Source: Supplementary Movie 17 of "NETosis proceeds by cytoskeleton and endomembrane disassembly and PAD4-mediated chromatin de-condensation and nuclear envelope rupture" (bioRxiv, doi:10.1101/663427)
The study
The authors film living mouse and human blood neutrophils and neutrophil-like dHL-60 cells, stimulated to undergo NETosis (release of DNA as extracellular traps), to describe the cellular events and test the role of the enzyme PAD4, which converts arginine to citrulline.

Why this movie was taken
It compares blood neutrophils from wild-type mice (top row) and PAD4 knockout mice (Padi4 KO, bottom row). Left: DIC at the coverslip surface (Z = 0 µm). Middle: ER-Tracker Red alone, in grey, labelling the endoplasmic reticulum and nuclear envelope. Right: overlay of ER-Tracker (green) and the DNA stain SiR-DNA (red); overlap looks yellow. Middle and right are spinning-disk confocal images 3 µm above the coverslip. Ionomycin (4 µM, a calcium ionophore) is added when the "+Ionomycin" label appears. Frames are 2 min apart; the printed clock runs from -6 to 262 min, and its zero is a plasma membrane event chosen by the authors, not drug addition. Scale bar 5 µm.

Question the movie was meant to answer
How do the ER, nuclear envelope and DNA behave over time after ionomycin, and does this differ between wild-type and PAD4 knockout neutrophils?

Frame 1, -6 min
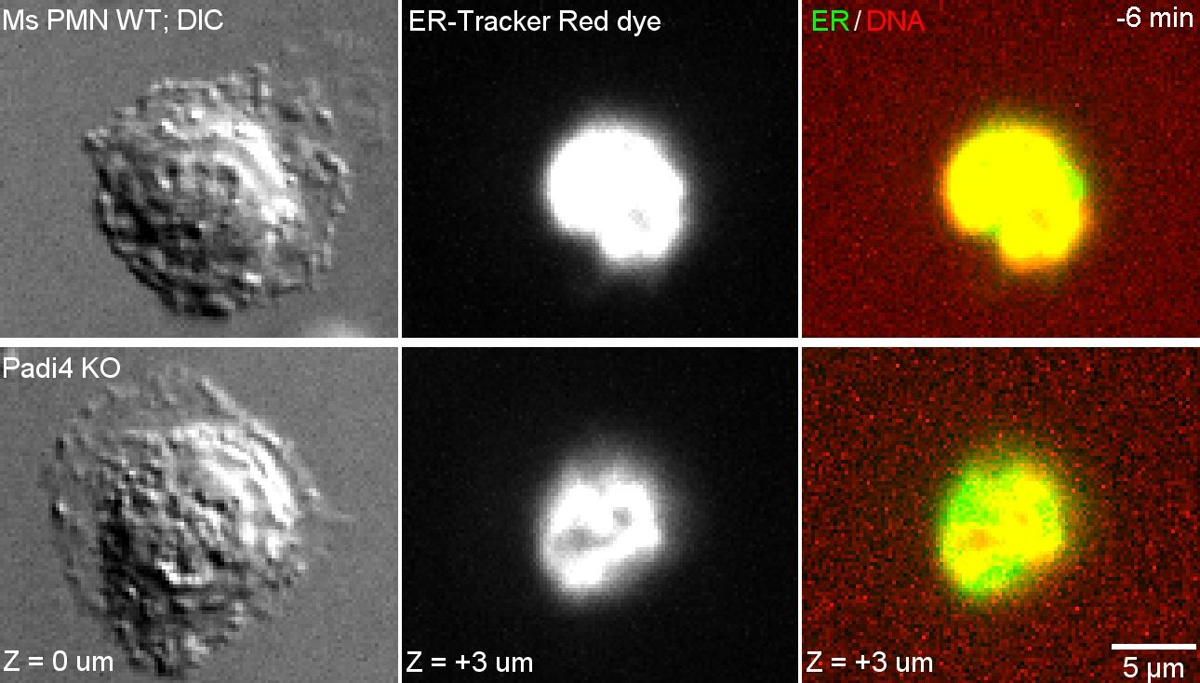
Both neutrophils are intact, adherent and apparently still untreated, since the ionomycin label has not yet appeared. Each has spread a thin, ruffled margin over the coverslip, about 15 µm across in DIC, while its ER and nucleus sit in a narrower cell body that is about 8 µm wide 3 µm higher up.

A mouse neutrophil normally folds its compact chromatin into a lobed or ring-shaped nucleus, enclosed by an envelope continuous with the ER and supported by lamins. Ionomycin will raise cytosolic calcium, which is known to activate PAD4. PAD4 citrullinates histones, removing the positive charge on arginine and loosening their hold on DNA. The experiment asks whether the ER and envelope still break down, and DNA still escapes, when PAD4 is missing.

For now, DNA stays confined to the cell body in both genotypes. In the knockout, ER-Tracker surrounds darker pockets where DNA signal dominates, probably nuclear lobes, so ER and chromatin still occupy distinct territories. In the wild-type cell, ER-Tracker is saturated, so the heavy overlap with DNA cannot be read as mixing; the notch in its outline may reflect cell-body or nuclear shape. The brightness difference between genotypes could simply be dye loading.

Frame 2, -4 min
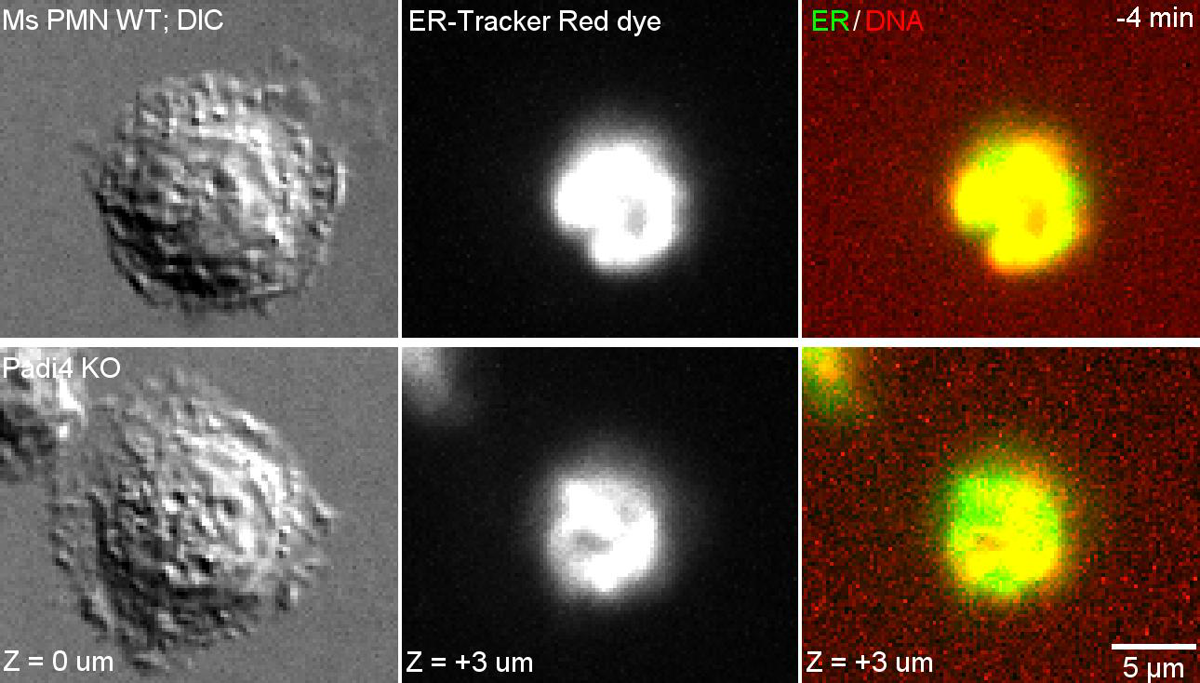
Both neutrophils are still alive and motile, reshaping a soft cell body and nucleus without any step of NETosis, and the ionomycin label has still not appeared. The wild-type cell's spread margin becomes rounder as its ruffles turn over, probably through ordinary actin remodelling. The knockout stays widely spread, and another neutrophil has reached its edge, probably by crawling.

The wild-type notch persists but changes shape, so it is a real fold in the cell body, probably between nuclear lobes. A pocket with less ER-Tracker has become clearer beside it, and DNA dominates there. This suggests that the wild-type cell, like the knockout, still keeps chromatin and ER in partly separate territories. In the knockout, one pocket has filled in while another remains. Lobes shifting through the fixed imaging plane explain these changes more simply than envelope breakdown, since DNA remains within the cell body in both genotypes. No PAD4-dependent difference is evident yet.

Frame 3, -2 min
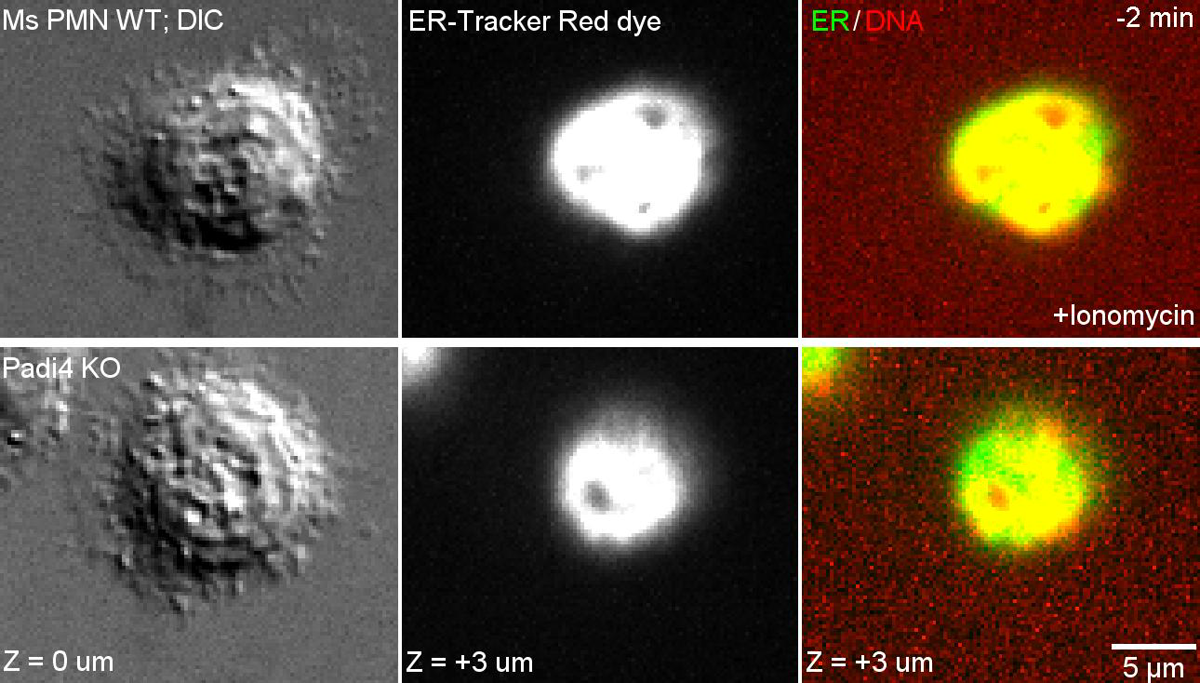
Ionomycin is now on, and both neutrophils draw in their spread margins and round up, probably as calcium enters and the actin cortex contracts or its lamellar actin is dismantled. In the wild-type cell, the broad ruffled sheet gives way to a compact, domed body ringed by fine projections, likely retraction fibres still stuck to the glass. The knockout shows a similar fringe, so this early response apparently does not need PAD4.

As the wild-type cell rounds up, more of its body probably rises into the plane 3 µm up: its ER area widens from about 8 to 9 µm, while the knockout's stays near 7.5 µm. ER-Tracker now covers most of the wild-type notch, but the DNA outline keeps deep clefts, so the nucleus is still lobed and the notch was probably a gap between lobes that ER-rich cell body has filled. Small ER-poor, DNA-rich pockets remain, three in the wild-type and one clear one in the knockout. DNA is still inside both cells, but saturated ER-Tracker prevents judging whether the envelope is intact.

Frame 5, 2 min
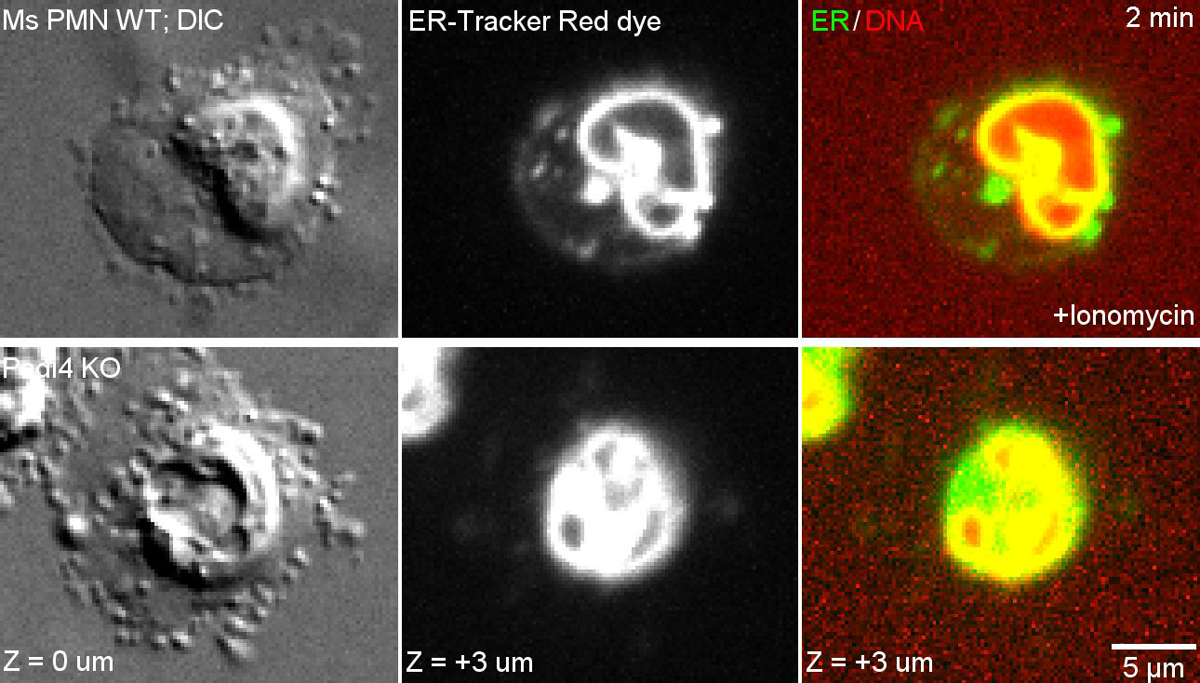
Both neutrophils now shed surface membrane and lose their ruffled cortex: by 0 min, small round bodies, probably plasma-membrane microvesicles, surround each cell, and smooth, clear cytoplasm surrounds or flanks the nuclear region. The authors set time zero at the first microvesicle shedding, which they report is always preceded by actin disassembly [PMC7502743], so loss of cortical actin probably underlies it here too. Because the knockout does it as well, PAD4 is not required.

In the wild-type cell, the ER then breaks up. Scattered ER-Tracker puncta appear at 0 min, and by 2 min the saturated mass has thinned to isolated vesicles, a bright remnant in the nuclear bend and a crisp rim. That rim appears continuous around the curved, DNA-filled nucleus, so ER vesiculation precedes any visible envelope rupture here. The knockout shows only faint puncta and keeps dense ER around several DNA-rich pockets, so its ER lags; one cell cannot tie that to PAD4.

The exposed wild-type nucleus supports reading the earlier pockets as lobes and the earlier notch as the gap between them.

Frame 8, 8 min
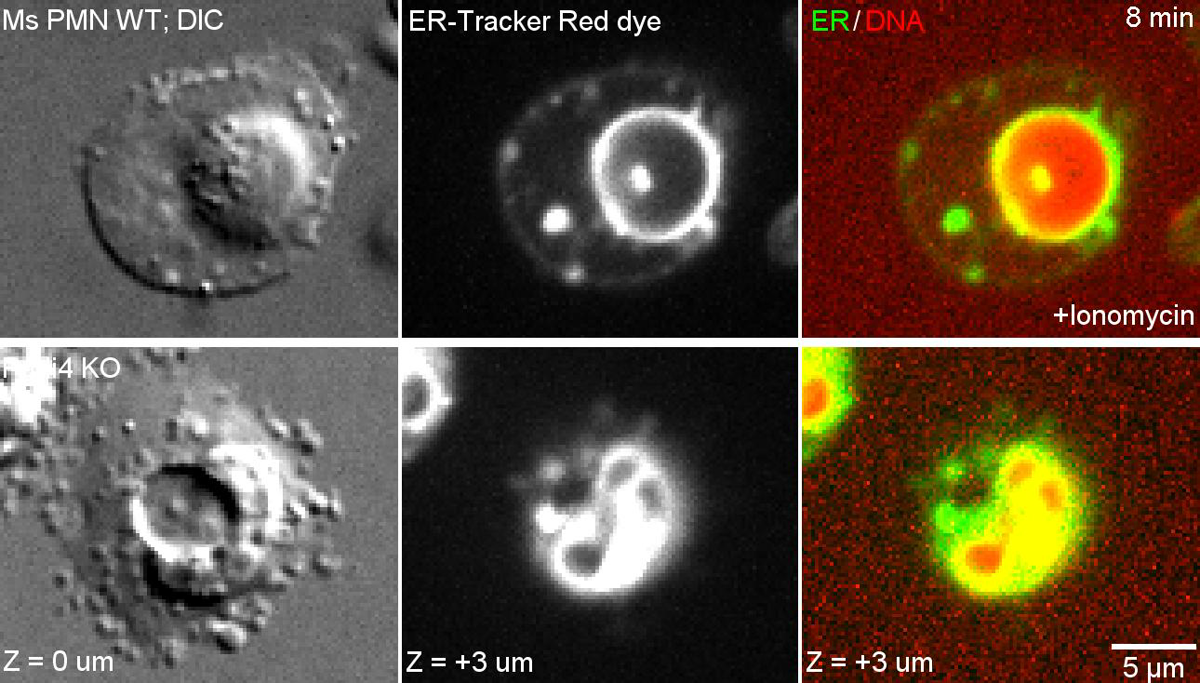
The wild-type neutrophil's nucleus rounds up and loses its lobes, becoming a sphere about 7.5 µm across by 8 min. The bend between lobes narrows to a fold by 4 min. By 6 min the lobes share one round outline, leaving an ER-Tracker-bright spot inside that shrinks by 8 min, probably a closing envelope fold with trapped ER. In this plane the DNA outline does not grow but shrinks, from about 8.2 to 7.7 µm across, so the visible change is merging and rounding, not swelling. A softened lamina, lost cytoskeletal constraint or relaxed chromatin could each let the lobes merge; PAD4 citrullination of histones could contribute, but isn't measured, and the near-saturated DNA signal hides decondensation. DNA fills the nucleus behind an unbroken rim, so rounding precedes any visible envelope rupture. The remaining ER consolidates into fewer vesicles, one especially large.

The knockout's ER now starts to fragment too, with puncta and an ER- and DNA-poor gap on one side by 8 min. ER vesiculation therefore seems delayed rather than PAD4-dependent. Its nucleus, however, keeps separate lobes wrapped in dense ER, the clearest difference so far, although from one cell each.

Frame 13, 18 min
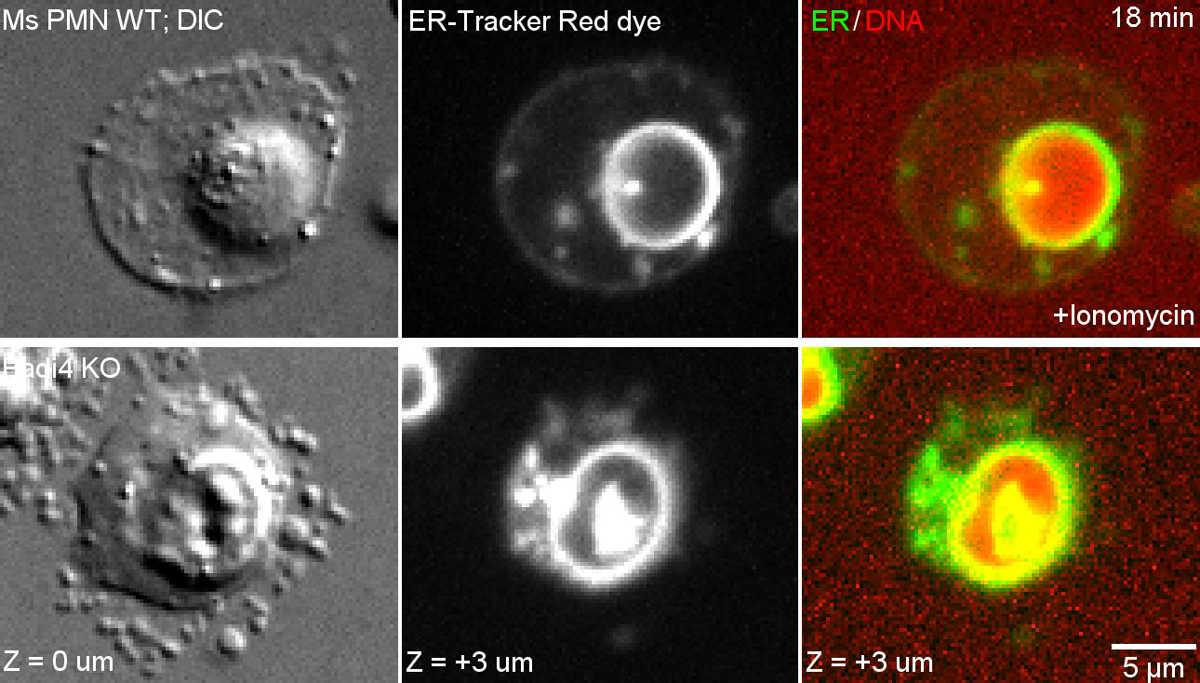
The knockout's nucleus now goes through the envelope exposure and rounding that the wild-type nucleus completed by 8 min. Its dense ER thins along the outer side, revealing a crisp rim around an oval of about 7 by 8.5 µm. Inside lies a large ER-bright core, much like the ER in the wild-type nuclear bend at 2 min. DNA signal is nearly as strong over this core as beside it, so the core is probably infolded envelope and ER with chromatin above or below, not a DNA-free space. The core's shape varies as the nucleus shifts through the plane, but the outer contour is smoother by 18 min. I therefore overstated lobe retention as a genotype difference: lobe rounding looks delayed and incomplete, but doesn't strictly need PAD4. Its cytoplasmic ER stays clumped on one side.

The wild-type nucleus contracts slightly after rounding, from about 7.7 to 7.0 µm, mostly by 12 min, perhaps through water loss or tighter chromatin, although a small shift in height would look similar. Its inner ER spot now meets the rim, supporting a remnant envelope infold. Loose ER vesicles move micrometres between frames, probably drifting in a cytoplasm with little cytoskeleton left. DNA remains inside both envelopes, with no visible rupture.

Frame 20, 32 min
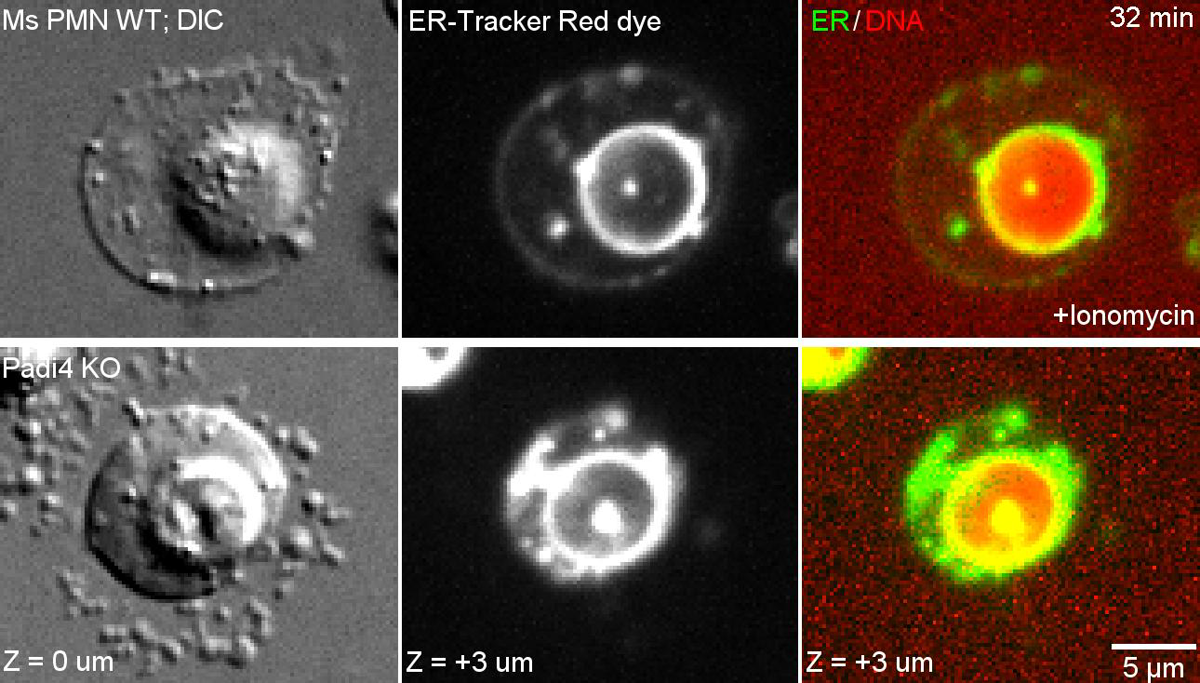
The knockout nucleus now completes most of the rounding it had begun: its envelope changes from an oval to a near-circle, and the wedge of ER-bright material inside shrinks to a compact spot, most clearly over the last few minutes, as expected if lobes merge and the fold between them closes. This resembles the wild-type sequence roughly 25 min later, strengthening the view that PAD4 may speed rounding but isn't strictly required. While rounding, the knockout nucleus also becomes smaller, from about 7.7 to 7.3 µm in average width. The knockout's cell margin becomes smoother and rounder, consistent with further loss of cortical support, yet dense ER remains clumped around its nucleus.

The wild-type nucleus does the opposite: it becomes more circular and slowly enlarges, from about 7.0 to 7.4 µm, as would happen if chromatin were loosening and pressing on the envelope, though decondensation itself isn't measured. Its inner ER spot now sits clear of the rim, so it is either a detached remnant or a thin infold connected outside this plane. ER vesicles still drift, while some ER persists as knobs on the envelope. Both envelopes still retain DNA; the wild-type plasma membrane also remains visible as a faint continuous outline.

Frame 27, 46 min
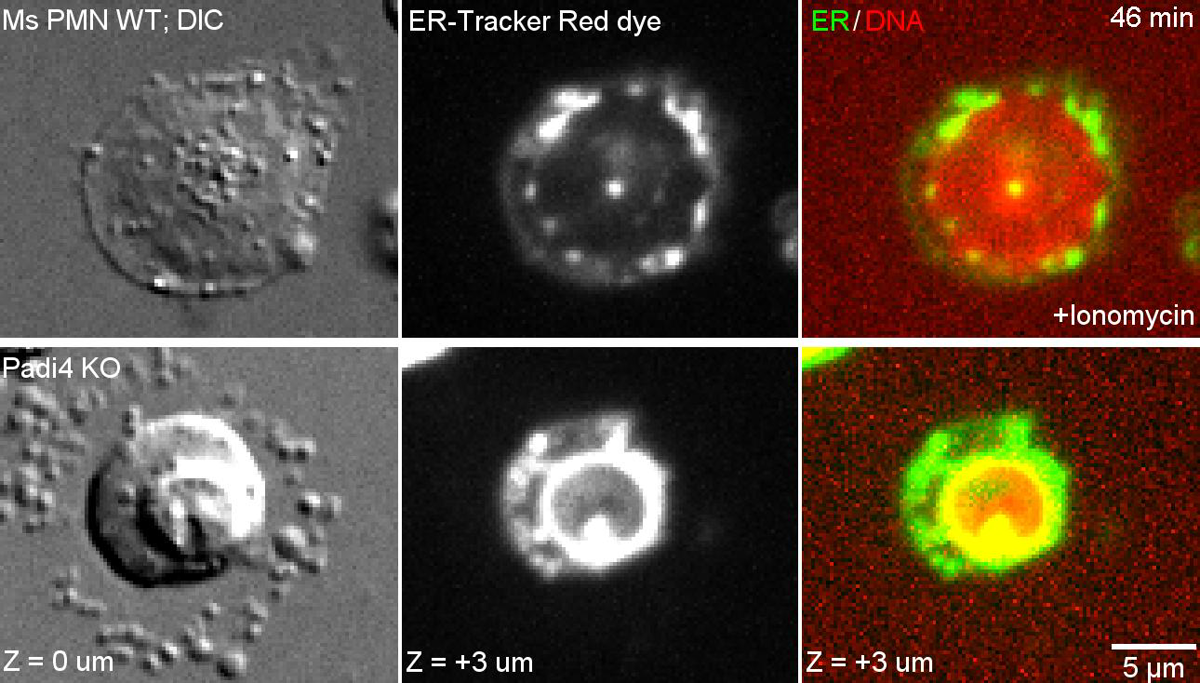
The wild-type nucleus now ruptures and its chromatin expands into the cytoplasm. The nucleus first keeps enlarging slowly, from about 7.4 to 7.7 µm, behind a rim that is still continuous at 44 min; by 46 min the rim has gone, along with the domed nucleus in DIC. DNA becomes dimmer and spreads to almost 11 µm across within that one interval, as expected if decondensed chromatin, probably already under compression, burst through a weakened lamina and envelope. In human neutrophils given PMA, envelope rupture likewise coincides with the start of chromatin swelling [PMC6138659]. ER-Tracker patches, probably torn envelope plus displaced ER vesicles, now line the cell periphery. The inner spot remains amid the DNA, favouring a detached remnant trapped in chromatin over an infold. DNA stays within the faint cell outline, so this is nuclear release, not yet extracellular release.

The knockout's envelope stays closed and its ER clumped, while its nucleus shrinks further, to about 7 µm. Its ER-bright wedge again broadly joins the rim, so I was premature in suggesting that its fold was closing. The genotypes now differ in rupture, but PAD4 loss could still only be delaying it.

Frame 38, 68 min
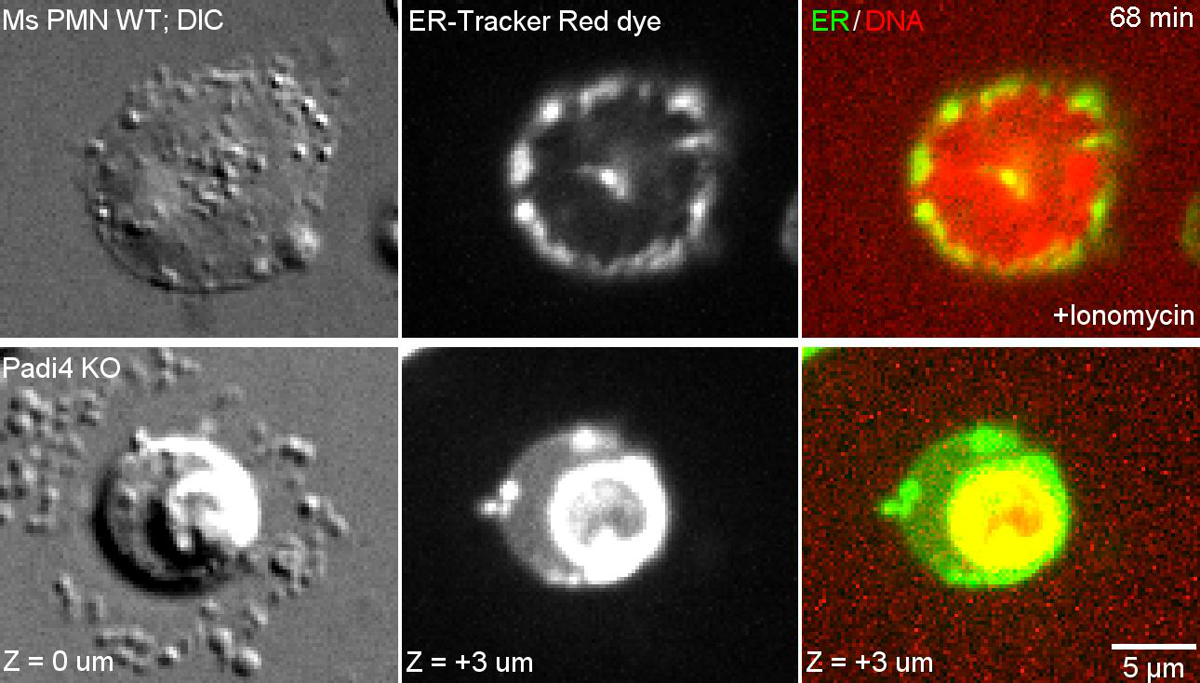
The wild-type neutrophil's freed chromatin now fills the space left inside the cell and then stalls. By about 50 min DNA reaches the side it had not yet occupied, and afterwards it holds at roughly 11.4 µm, hemmed in by ER. PMA-treated human neutrophils behave similarly, their chromatin stopping for a while at the cell membrane [PMC6138659]. Yet the DNA signal keeps brightening, by about a third between 48 and 68 min, so change continues at constant size: more dye may bind as chromatin opens, more may enter a leaky cell, or chromatin may settle into this plane. The scattered ER patches become a thinner, more continuous beaded ring, probably pushed against the cell periphery by swelling chromatin. The inner ER spot stretches into a streak and an ER spur points inward, so membrane remnants are probably being deformed within the chromatin. DNA stays within the cell's footprint; extracellular release isn't visible.

The knockout's cytoplasmic ER finally breaks down: the clumped meshwork gives way to diffuse signal with a few mobile puncta by about 60 min, as if ER has become unresolvably small vesicles or released dye. By 68 min, ER-bright bodies protrude from its margin, perhaps in a bleb. Its nucleus keeps a closed, thick ER-bright rim and wedge while shrinking to about 6.6 µm. ER vesiculation without rupture strengthens the view that these steps are separable.

